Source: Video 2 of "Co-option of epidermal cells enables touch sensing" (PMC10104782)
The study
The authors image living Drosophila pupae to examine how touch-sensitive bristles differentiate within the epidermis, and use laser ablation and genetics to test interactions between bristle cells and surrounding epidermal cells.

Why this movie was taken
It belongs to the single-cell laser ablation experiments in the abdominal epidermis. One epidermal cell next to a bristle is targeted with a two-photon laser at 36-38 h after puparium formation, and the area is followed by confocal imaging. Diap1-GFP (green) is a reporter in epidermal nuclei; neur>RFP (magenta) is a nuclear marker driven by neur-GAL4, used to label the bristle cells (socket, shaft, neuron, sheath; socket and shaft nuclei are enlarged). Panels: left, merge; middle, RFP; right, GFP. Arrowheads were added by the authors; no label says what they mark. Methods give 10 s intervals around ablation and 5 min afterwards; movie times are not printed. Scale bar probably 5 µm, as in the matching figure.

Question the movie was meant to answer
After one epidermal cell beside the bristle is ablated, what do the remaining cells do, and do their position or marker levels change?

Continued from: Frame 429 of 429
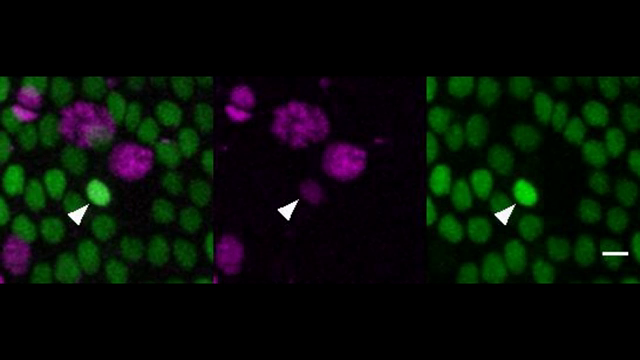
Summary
In a touch bristle, socket, shaft, neuron and sheath cells cooperate inside an epidermal sheet that also supplies a partner, named F-Cell on the opening card. The paper's 3D reconstruction movies show this cell wrapping the bristle cells. Times are frame numbers, because no clock is shown and images are held or replayed.

Before ablation (35-70), the target is an epidermal cell without detectable neur>RFP and with ordinary Diap1-GFP, its nucleus about 9 µm from that of one large bristle cell, probably the socket. Its GFP disappears at 71 and never visibly returns, favouring killing.

By 135, a surviving epidermal cell is marked beside the vacancy; it is probably the large bright nucleus of the earlier cluster, but the title card breaks tracking. Nuclei on opposite sides of the gap converge by 159-178. The marked nucleus goes from about 12 µm from the probable socket nucleus (135) to 8-10 µm around 254 and 9 µm at the end, close to the lost cell's spacing. Its Diap1-GFP, at first 1.2 times the typical neighbour, climbs gradually to about 1.7 times by 254 and 2.3 times by 429, while neighbours do not rise. Faint neur>RFP follows by 317-334 and is distinct by 396. The nucleus remains ordinary in size, suggesting co-option without conversion into a socket or shaft cell.

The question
The remaining epidermal cells rearrange, and one ends beside the probable socket cell at nearly the target's former spacing (compare 35, 135, 254 and 429). Both markers change in it. Diap1-GFP passes the brightest neighbours around 240-258, and neur>RFP rises from undetectable at 254 to faint at 334 and distinct at 396-429, its signal following the nucleus as it turns. Adjacent epidermal nuclei gain neither. The bristle cells persist.

This matches the companion movie of an unablated bristle, where one epidermal cell in the matching place brightens in Diap1-GFP and then gains low neur>RFP. The survivor therefore probably replaces the lost F-Cell. It is not proved: each condition is one bristle, the target was removed before showing either change, tracking is broken by the title card, and membranes and touch function are not shown.

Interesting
1. Three steps come in order: the survivor approaches the target's spacing, its Diap1-GFP rises above all neighbours (about 240-258), and RFP appears some 20 images later (317-334). The unablated bristle shows the same marker order. Position might trigger the new state, although slow reporter build-up could hide an earlier start. Moderate confidence. Test with membrane labelling, faster reporters and blocked cell movement.

2. Only one bordering cell gains the two markers, here and in the unablated bristle, although several border the large cells. This suggests a restricted signal, specific contact or inhibition among candidates, with other cells able to respond once the first is gone. Moderate confidence in one cell per bristle, low in the cause. Test by ablating successive replacements, ablating socket or shaft separately, and blocking candidate signals in each.

3. The polyploid nuclei deform and shift, and the small pair pivots around its partner. The gap between the large nuclei widens from about 14 to 19 µm, then narrows to about 12 µm; in the unablated bristle it widens from 14 to 20 µm and narrows to 15 µm. The rearrangement is therefore probably ordinary morphogenesis, not an ablation response. Confident about the movements, not their cause, since tilt and depth contribute. Test with volumetric imaging of membranes, actin and microtubules, then perturb each cytoskeleton.

